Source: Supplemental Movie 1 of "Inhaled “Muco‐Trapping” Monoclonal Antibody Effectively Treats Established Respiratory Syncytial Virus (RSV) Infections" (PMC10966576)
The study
The authors make versions of the anti-RSV antibody motavizumab that differ in their Fc sugars, and test how they affect RSV movement in human airway mucus and RSV infection in animals.

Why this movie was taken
It is cited for the untreated condition, fluorescently labelled, purified RSV-A2 virions in fresh native human mucus with no antibody added. The mucus came from the endotracheal tubes of surgical patients; whether this sample is adult or pediatric is not stated. The identification rests on the supplied caption; the frames carry no label. Single panel, fluorescence shown in yellow; the dye is not named in the text. The label marks virions; the paper does not identify individual spots or larger bright objects. Imaged at 37°C with a 100x objective, 66.7 ms per frame (15 Hz), 300 frames, about 20 s. Nominal pixel size 0.156 µm, so the field is about 80 µm wide if uncropped and unscaled. No scale bar or clock.

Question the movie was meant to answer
How do RSV particles move, if at all, in native airway mucus, and how much does this vary between particles?

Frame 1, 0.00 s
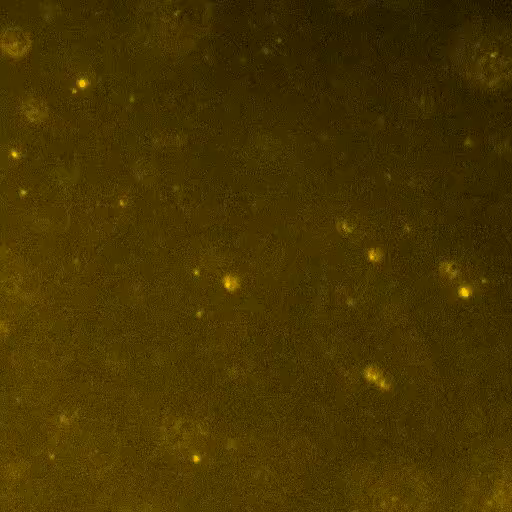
RSV virions are suspended at different depths in human airway mucus, a hydrated gel built mainly from the mucins MUC5AC and MUC5B. RSV is an enveloped virus, known from other work to range from spheres of about 100-300 nm to micrometre-long filaments. In the airway, virions must cross this gel to reach ciliated cells before beating cilia clear the mucus. Here the mucus is outside the body, so virions can move only by thermal diffusion or be carried by drift of the gel.

The experiment probes whether the mesh lets virions through or holds them by size or adhesion. A free 200 nm particle in water at 37°C would move roughly a micrometre between frames; a trapped one would jiggle in place. Antibody can add a third restraint, as virion-bound IgG forms weak Fc-mucin bonds. None was added here, but the donor's own anti-RSV antibodies could be present.

The labelled population is sparse and mixed: compact points, probably single virions or small clusters, lie among larger bodies, including a touching pair, that may be aggregates or virus stuck to debris. Hazy, ring-like signals probably come from particles out of focus, so apparent size is not virion size. One frame cannot show which particles are mobile.

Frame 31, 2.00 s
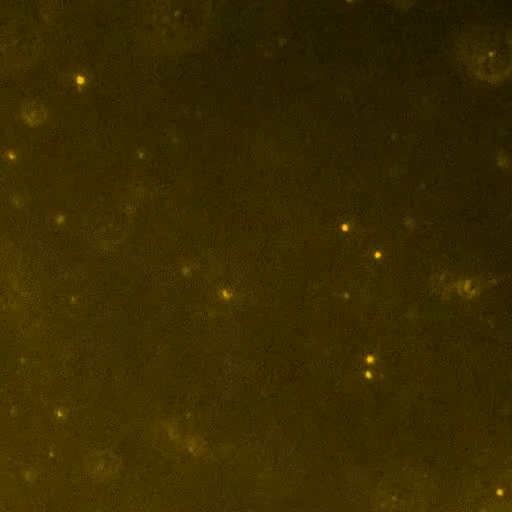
The labelled RSV particles are mobile but unequally restrained, so this mucus does not hold them as a rigid trap. If the nominal scale applies, most bright particles end about 0.1-1.0 µm from where they began, while a central one has moved nearly 2 µm. A free 200 nm particle in water would typically travel about 5 µm in 2 s, so these are slowed, by mesh crowding, adhesion or their own size if they are clusters. Their directions differ, and some sharpen while others blur, which favours thermal motion in depth as well as sideways over bulk gel drift. Some faint points cannot be matched across the interval, probably because they moved in depth, so the most mobile virions may be undercounted.

The touching pair resolves into two points that start and end about 2.3 µm apart while their axis swings by roughly 50 degrees. They could be loosely linked, perhaps by a mucin strand, or be separate particles that happen to stay close. Several larger bodies sharpen into compact points, so defocus had inflated their size. Faint points inside the broad haloes at the top and upper right hardly move, so they may be stuck or lie outside the mucus.

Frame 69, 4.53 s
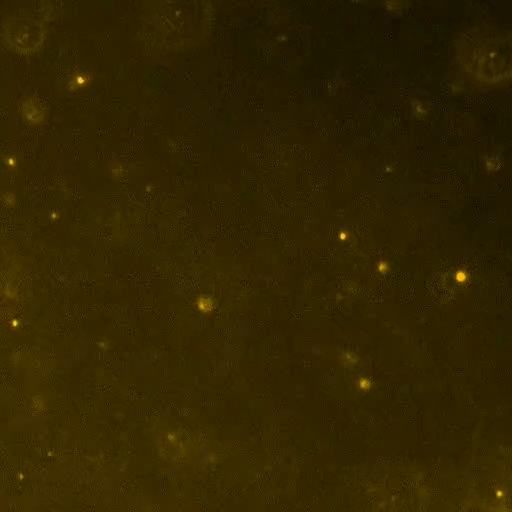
The mucus lets some RSV particles roam several body-lengths while others end where they began, so apparent restraint is uneven. On the nominal scale, the central particle wanders about 3.6 µm in steps of roughly 1 µm per 0.4 s, about half the step expected of a 200 nm sphere in water, so it is hindered but probably not bound. Two others shift about 1.4 and 2 µm, whereas the bright upper-left particle ends where it started and the one at the lower-right edge ends barely displaced. The upper-left one still steps about 0.6 µm per 0.4 s in between, so it has wandered back rather than been firmly held. Such differences argue against whole-gel drift.

The pair is probably not firmly linked; both fade out of focus together, then two spots, probably the same ones, reappear and end about 4.7 µm apart, twice their earlier spacing. A loose strand or shared local flow remains possible. The hazy body at the right yields one sharp, bright particle as it comes into focus, beside a second that stays hazy, and fainter points come and go, consistent with continuing motion in depth.

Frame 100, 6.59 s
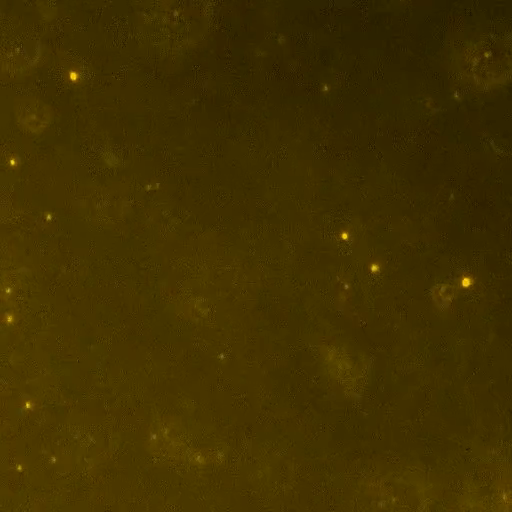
RSV particles keep moving through the mucus in depth as well as sideways, with hindered rather than free diffusion. On the nominal scale, most in-focus bright particles end about 0.2-1.3 µm from their 4.53 s positions, against roughly 5 µm for a free 200 nm sphere in water. Their directions differ: the upper-left particle and the rightmost bright one each shift about 1.3 µm, roughly opposite ways, which again argues against whole-gel drift.

Depth motion is faster to notice: one upper-right particle sharpens for under a second, then fades, and the bright one left of centre blurs within the last 0.33 s. The loose pair goes steadily out of focus together, compatible with shared local flow or a soft connection, though chance remains possible.

The upper-left and lower-right particles, which ended the previous interval near their starts, each move about 1 µm or more, so firm attachment to glass or mucin is unlikely.

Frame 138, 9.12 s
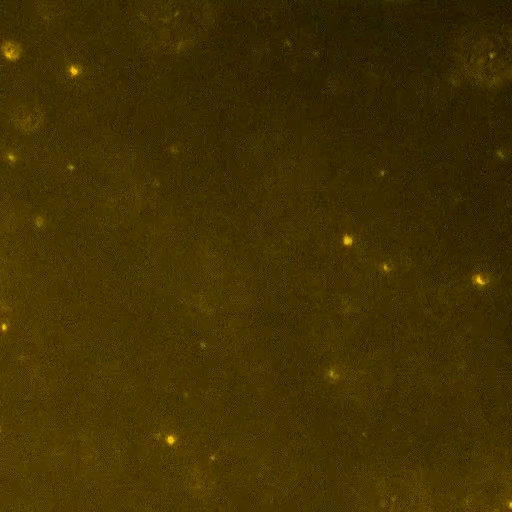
Diffusion continues to carry RSV particles through the mucus, but slowly. On the nominal scale, eight traceable particles move about 0.7-2.3 µm in 2.5 s, where a free 200 nm sphere in water would typically cover nearly 6 µm. That implies an effective diffusivity roughly 10-20-fold below water, a rough figure biased toward bright particles that stay in focus and may be clusters. Mesh crowding, transient adhesion or larger size could each explain the slowing.

The two rightmost bright particles both shift rightward, by about 1.8 and 2.3 µm, so local drift may contribute. Two at the left edge move leftward instead, so the gel is not simply translating.

Slow depth motion also shows: a diffuse ring in the lower mucus becomes one sharp particle by 8.72 s, and the upper-left ring tightens and brightens by 9.12 s. A faint point, probably a dimmer virion, stays traceable for over a second with steps under 1 µm, so slowing is not confined to bright particles.

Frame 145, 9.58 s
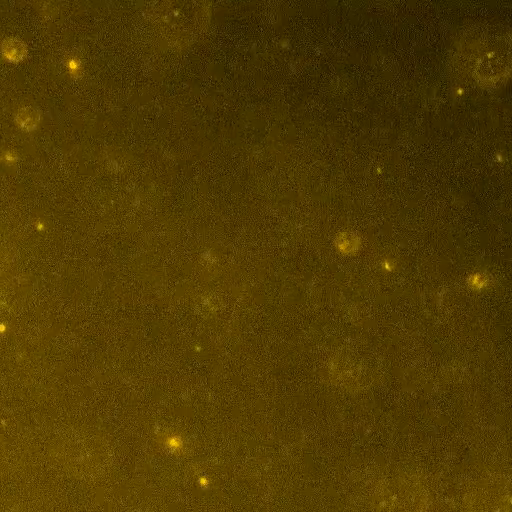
RSV particles keep spreading slowly through the mucus, more like a crowd in a viscous medium than one locked in cages. On the nominal scale, a dozen traceable particles move about 0.3-1.0 µm in 0.46 s, against roughly 2.5 µm for a free 200 nm sphere in water. That is again roughly 10-20-fold slower diffusion, as over the previous 2.5 s. Tight caging would have made motion level off at longer times, though this comparison is rough.

One particle beside the upper-right halo behaves differently. It stays hazy and nearly still, sharpens at 9.32 s, then shifts about 1.5 µm in 0.13 s, close to water-like speed. It may have slipped into a looser pore or broken a brief contact, but one step could be chance.

The central and upper-left particles blur into rings while a lower hazy one condenses to a point. Because these changes cluster late, a small focus or sample shift may add to diffusion in depth.

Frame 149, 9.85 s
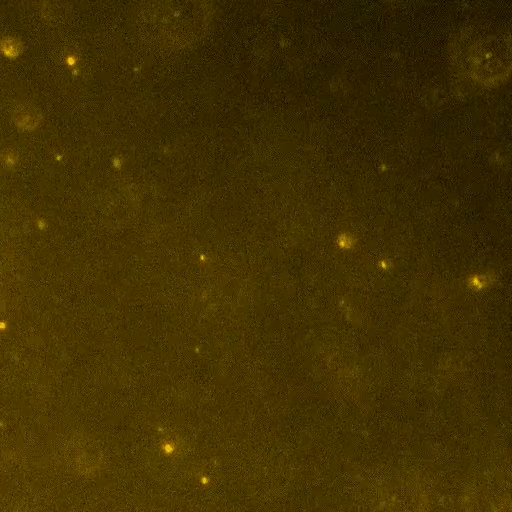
Hindered diffusion continues to redistribute RSV particles in the mucus. On the nominal scale, about a dozen traceable particles end roughly 0.2-1.3 µm from their 9.58 s positions, against nearly 2 µm for a free 200 nm sphere in water over this 0.27 s. That again suggests roughly tenfold slowing, with a wide spread over so short a time. The lower bright particle moves furthest, while its neighbour barely shifts, so whole-gel drift cannot explain its step.

The earlier fast mover beside the upper-right halo is sharp at 9.65 s and gone at 9.72 s. It probably left the focal plane, hinting at a weakly hindered subpopulation that tracking easily loses. Meanwhile, hazy signals near mid-mucus and at upper left condense into points, probably virions or small clusters coming into focus.

The upper-left and central rings also tighten, but the lower bright particle stays compact rather than blurring again. This weakens the earlier shared-focus-shift explanation and favours independent depth motion, though a small shift remains possible.

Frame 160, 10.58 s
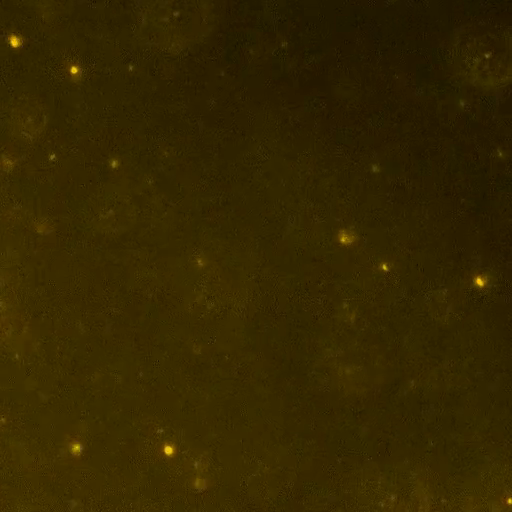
Most labelled RSV particles remain slowed but not immobilised, while a few move faster in depth. On the nominal scale, thirteen traceable particles move about 0.3-1.8 µm in 0.73 s, against about 3 µm for a free 200 nm sphere in water. This again suggests roughly tenfold slower diffusion.

One bright upper-left particle creeps about 1.6 µm downward in small, similarly directed steps while its neighbour nearer the edge ends about 1.6 µm higher. That could be chance or very local flow, but not whole-gel drift.

Two left-side particles, one near the top and one in the lower mucus, condense from rings to points between 10.45 and 10.58 s. Another at the left edge dissolves into haze soon after 9.98 s. Because several bright particles stay compact throughout, independent depth motion is likelier than a common focus shift. Such quick changes, perhaps around a micrometre in depth, hint at looser pores that sideways tracking misses. The background dims, but it had fallen and risen again earlier, so illumination or display variation explains this better than bleaching.

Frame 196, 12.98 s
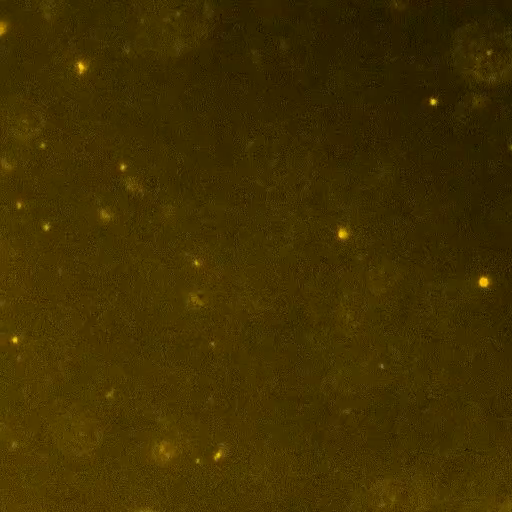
RSV particles in this mucus differ widely in how far they get, though even the farthest-travelling one remains hindered. On the nominal scale, the rightmost and right-central bright particles wander by about 1 µm but end only 0.6-0.8 µm from their starts, and the upper-left one moves nearly 3 µm. A dimmer particle in the lower mucus covers about 5 µm, close to the 5-6 µm of a free 200 nm sphere in water. It lingers until 11.38 s, then shifts about 3.5 µm by 12.18 s. Yet its single-frame steps average only about 0.4 µm, before and during the run, against about 0.9 µm in water. That implies roughly fivefold slowing, so the run is probably a chance string of similarly directed steps rather than release from a tight pore or a brief contact.

A left-side particle sharpens, blurs, sharpens and blurs again while staying within about 2 µm sideways, as the upper-left one remains compact until 12.58 s. This supports independent motion in depth.

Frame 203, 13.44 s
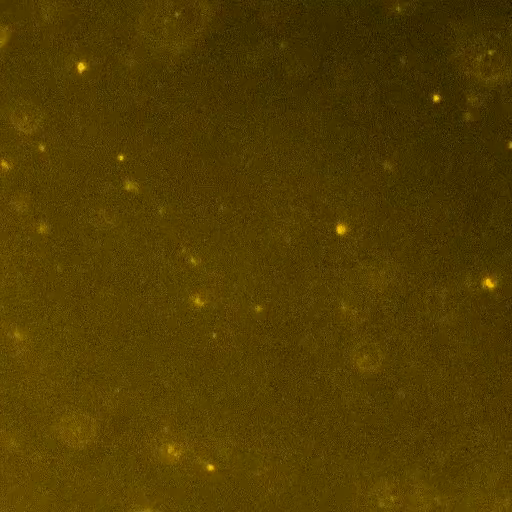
Restraint in the mucus varies between RSV particles only a few micrometres apart. On the nominal scale, ten traceable particles move about 0.2-1.5 µm in 0.46 s, again roughly tenfold slower diffusion. But a bright one in the lower mucus covers about 2.2 µm, close to the 2.5 µm of a free 200 nm sphere in water. It gets there in several similarly directed steps, while a dimmer particle beside it stays within about 0.5 µm until lost at 13.44 s, and a hazy neighbour shifts the opposite way. Shared flow is therefore unlikely. The bright particle's single steps average about 0.5 µm, half those in water, so it is weakly hindered rather than free, and its run is partly luck of direction. Brightness does not reliably predict slowness here.

Depth motion is also uneven. A hazy upper-right particle sharpens at 13.18 s and blurs by 13.31 s, while one nearer mid-mucus condenses gradually from haze. Two left-edge particles dissolve into haze as another sharpens, which again favours independent movement over a focus shift.

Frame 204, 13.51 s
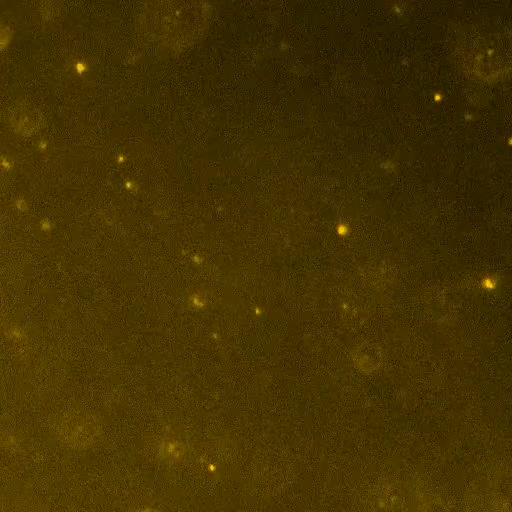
RSV particles take only small thermal steps during this single frame interval, so nothing qualitatively new happens in the mucus. On the nominal scale, about fifteen traceable particles shift roughly 0.1-0.7 µm in 0.07 s, against nearly 1 µm for a free 200 nm sphere in water. The implied slowing, very roughly five- to tenfold, fits the earlier estimates, although position error inflates such short steps.

The differences between particles may be chance in a single step. Both bright particles right of centre barely move, while one at the right edge and two dimmer ones farther left shift about 0.6-0.7 µm. The bright lower particle, probably the recent fast mover, shifts only about 0.2 µm, so its run may have been a brief random excursion.

Two left-side particles condense from haze as a faint upper-right one fades, consistent with continued depth motion. The background drops across the whole field in one frame, which is too abrupt for bleaching and supports an illumination or display change.

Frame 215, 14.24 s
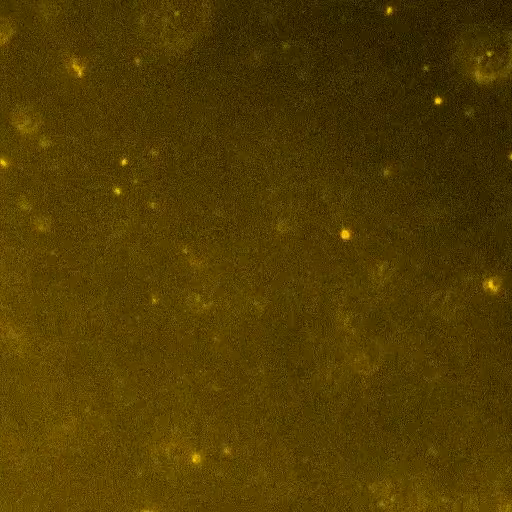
Three RSV particles travel much farther than the rest, but mainly because their steps happen to line up, not because they have escaped the mucus. On the nominal scale, seven of ten traceable particles end about 0.2-1.3 µm from their starts, against about 3 µm for a free 200 nm sphere in water over 0.73 s. The lower bright one covers about 2.9 µm, one at the right edge over 2 µm, and the lower member of a left-side pair about 2 µm. Their different directions rule out whole-gel drift.

Their single-frame steps average about 0.3-0.5 µm, within the range of their slower neighbours and well short of the 0.9 µm expected in water. The lower particle, after its brief pause, steps as it did before, so it looks steadily but weakly hindered, about fourfold below water, with runs and pauses largely by chance.

Depth motion continues. The upper-left particle blurs and the lower-central point fades after 13.98 s, while the topmost one sharpens and a new point, probably from another depth, appears by 13.98 s.

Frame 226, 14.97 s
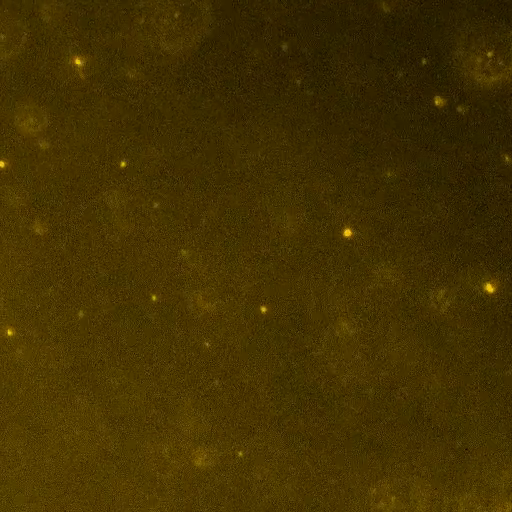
Different RSV particles now travel farthest, as expected if long runs are largely chance rather than the mark of a lastingly freer group. On the nominal scale, eight well-focused particles end only about 0.2-1 µm from their 14.24 s positions, against about 3 µm for a free 200 nm sphere in water. The previously fast lower particle ends roughly 0.8 µm away, while its dimmer right-hand neighbour moves about 2 µm.

The lower particle still takes single steps of about 0.5 µm, as it did during its run, so its hindrance has not visibly changed; only the directions no longer add up. Its sideways path also misses its depth motion. It blurs by 14.38 s, sharpens at 14.64 s and blurs again by 14.84 s. Its neighbour shares the first blur but then stays sharp, arguing against firm linkage.

Depth exchange is brisk elsewhere: the lower member of the left-side pair drops out of focus after 14.84 s, the topmost particle fades after 14.64 s, and a mid-mucus one condenses by 14.84 s. Compact particles right of centre make a field-wide focus shift an unlikely sole cause.

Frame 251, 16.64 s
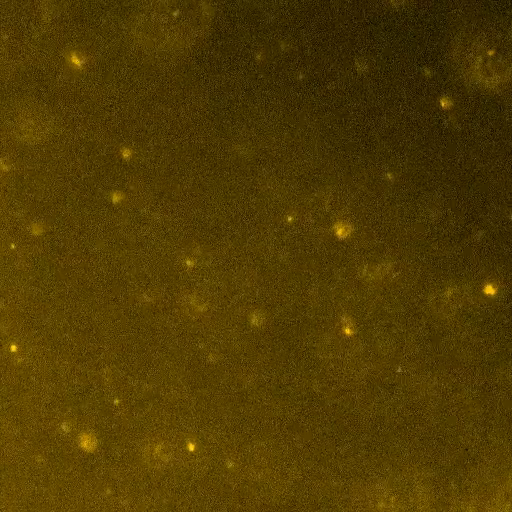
Hindered diffusion still governs the RSV particles, with restraint varying between neighbours. On the nominal scale, ten traceable particles end about 0.3-2.6 µm from their 14.97 s positions, against nearly 5 µm for a free 200 nm sphere in water over 1.67 s. The lower left-edge particle makes most of its 2.6 µm shift by 15.84 s, then stays within about 0.5 µm, probably pausing in tighter mesh or simply by chance.

A hazy patch in the lower mucus resolves into at least two signals by 15.24 s. One sharpens and the other stays hazy, so these are separate virions or clusters at different depths.

Particles move through focus mostly on their own schedules. Two left-side ones are sharp around 15.7-15.84 s and hazy by 16.11 s, but the left-edge and rightmost bright particles stay compact throughout, and a lower-left ring tightens steadily from 16.11 to 16.64 s. Depth diffusion explains this better than a shared focus shift, though a small one cannot be excluded.

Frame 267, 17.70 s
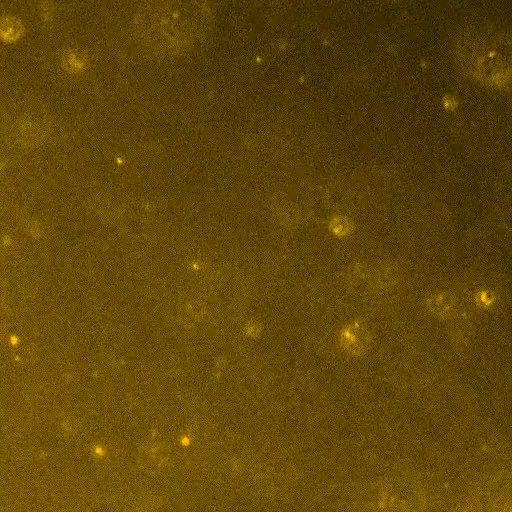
RSV particles continue hindered diffusion, and their paths now overlap in projection without clear evidence of binding. On the nominal scale, twelve traceable particles end about 0.5-2.2 µm from their 16.64 s positions, against nearly 4 µm for a free 200 nm sphere in water over 1.07 s.

Near the lower bright particle at right, a faint companion becomes distinct and their spacing grows from roughly 1 µm at 17.17 s to 2 µm, so they are probably separate virions or clusters, though a flexible link is possible. A third, hazy signal tightens and slides over them by 17.70 s. Its blur places it at another depth, so this is more likely a passing than aggregation.

A faint point in the hazy patch above is sharpest at 17.17 s and lost by 17.50 s, consistent with a mobile virion crossing focus. Opposite focus changes alone would not prove independent depth motion, since one focus shift can sharpen particles on one side of the plane and blur those on the other. But particles change focus at different moments across the field, which does favour it.

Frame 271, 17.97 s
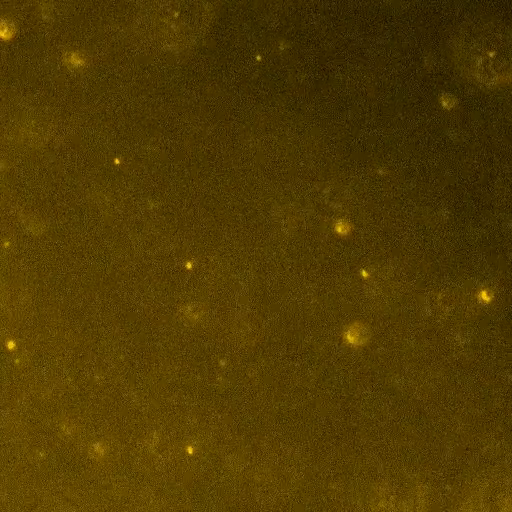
RSV particles keep diffusing under uneven restraint, and particles at different depths exchange quickly. On the nominal scale, about fourteen traceable particles end 0.1-1.6 µm away, mostly under 0.6 µm, against nearly 2 µm for a free 200 nm sphere in water. The sharp particle in the lower mucus moves furthest, with steps lengthening mostly in one direction. The mid-left one shifts about 1 µm by 17.84 s, then barely moves, so pauses and runs are not synchronised. Looser pores or brief contacts could explain this, as could chance.

In the hazy patch right of centre, a point appears at 17.84 s and then drifts only about 0.3-0.5 µm. It may be the virion lost there at 17.50 s, or another. At that same step the mid-mucus disc nearly vanishes and a lower-left particle blurs, but the field as a whole does not change focus then, so these are more likely separate depth movements.

The faint companion of the right-hand lower particle merges into its halo; that overlap does not establish binding.

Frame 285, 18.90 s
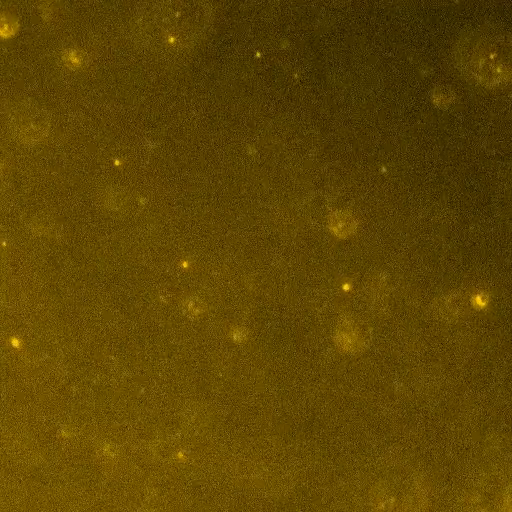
RSV particles remain hindered, although one between the two large discs right of centre makes a long run. On the nominal scale it ends about 3.6 µm away in 0.93 s, as far as the roughly 3.5 µm of a free 200 nm sphere in water. Its single-frame steps, however, average only about 0.45 µm, half those in water, so it diffuses roughly fourfold slower than free and owes its distance to steps that happen to line up. It reverses around 18.24-18.44 s, holds nearly still at 18.50-18.70 s, then takes three successive steps in a similar direction. About eight other traceable particles end only 0.1-1.6 µm away, and the two neighbouring discs shift little, so strong shared flow is unlikely. Looser mesh or loss of a brief mucin contact is possible, but chance suffices.

Exchange in depth also continues. A particle near the top comes into focus by 18.30 s, then moves about 2 µm before slowing, while a lower-left point stays sharp from 18.30 to 18.77 s and then fades. Both neighbouring discs blur between 18.57 and 18.77 s as a lower-central ring tightens. The rest of the field does not change focus with them, so separate depth movements are likelier than a shared focus shift.

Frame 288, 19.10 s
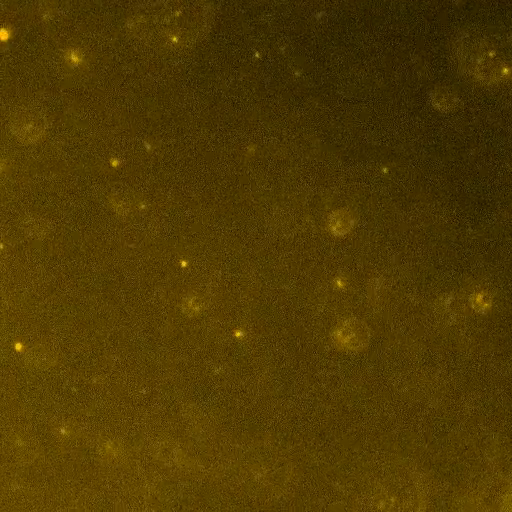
RSV particles stay hindered, and the one that ran between the two large discs now makes less headway. On the nominal scale it ends about 1.2 µm away, with successive steps of about 0.8, 0.6 and 0.2 µm as it blurs. It may have met tighter mesh or made a brief mucin contact, but chance is enough, and its depth motion is unseen. About a dozen other traceable particles end roughly 0.2-1.4 µm away, most under 0.6 µm, against about 1.6 µm for a free 200 nm sphere in water over 0.20 s.

A virion or cluster comes into focus over the upper-right halo and moves outward by about 1.1 µm, among the larger shifts here. The faint point already in that halo holds the position it has kept since the movie began, so it is probably stuck or lies outside the mucus, and the two are only overlapping in projection.

The upper-left and lower-central particles tighten to points while the mover and the bright right-hand one blur, and a bottom-left point is lost by 19.03 s. Depth diffusion, a small shared focus shift or both could explain this.

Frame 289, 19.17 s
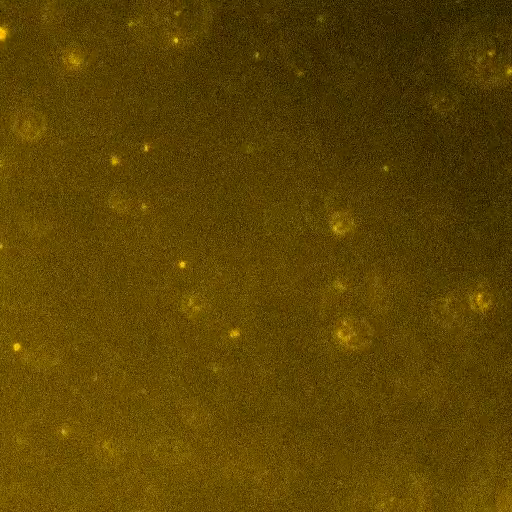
RSV particles take only small thermal steps in this single frame interval, so the restraint described earlier is unchanged. On the nominal scale, about fifteen traceable particles shift roughly 0.1-0.7 µm in 0.07 s, against nearly 1 µm for a free 200 nm sphere in water. Position error contributes to the smallest of these. Directions are mixed, so the mucus is not simply carrying them along.

The former runner between the two discs shifts about 0.3-0.5 µm and blurs further. Some of its apparent slowing may therefore be travel out of the focal plane, which would weaken the case for tighter mesh or a mucin contact.

The particle leaving the upper-right halo steps outward by another 0.7 µm, one of the longest steps here, while the halo's own faint point stays in place. They are unrelated objects in the same line of sight.

A left-side particle sharpens while the upper-left one blurs again; depth diffusion or a small shared focus shift could explain both.

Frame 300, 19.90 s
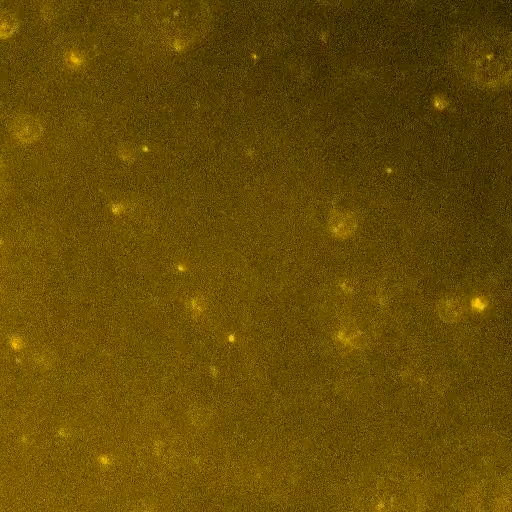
RSV particles finish the movie still diffusing through the mucus, mostly slowed but not locked in place. On the nominal scale, about a dozen traceable ones end roughly 0.1-1.2 µm away, against about 3 µm for a free 200 nm sphere in water over 0.73 s.

A dim left-side particle slides about 2 µm toward a hazy neighbour by 19.63 s, in steps averaging about 0.4 µm that happen to share a direction. It then merges with the neighbour's blur, which could be overlap in projection rather than binding.

The former runner between the two discs, or another virion passing there, sharpens only around 19.57 s. This supports unseen depth motion rather than lasting capture. Several scattered particles, including the bright right-hand one, tighten as top-left ones blur, so a small shared focus shift may contribute.

Over 20 s, restraint clearly differs between particles, consistent with uneven mesh, adhesion or unequal particle size. The runs and pauses along single paths need little more than chance to explain them.

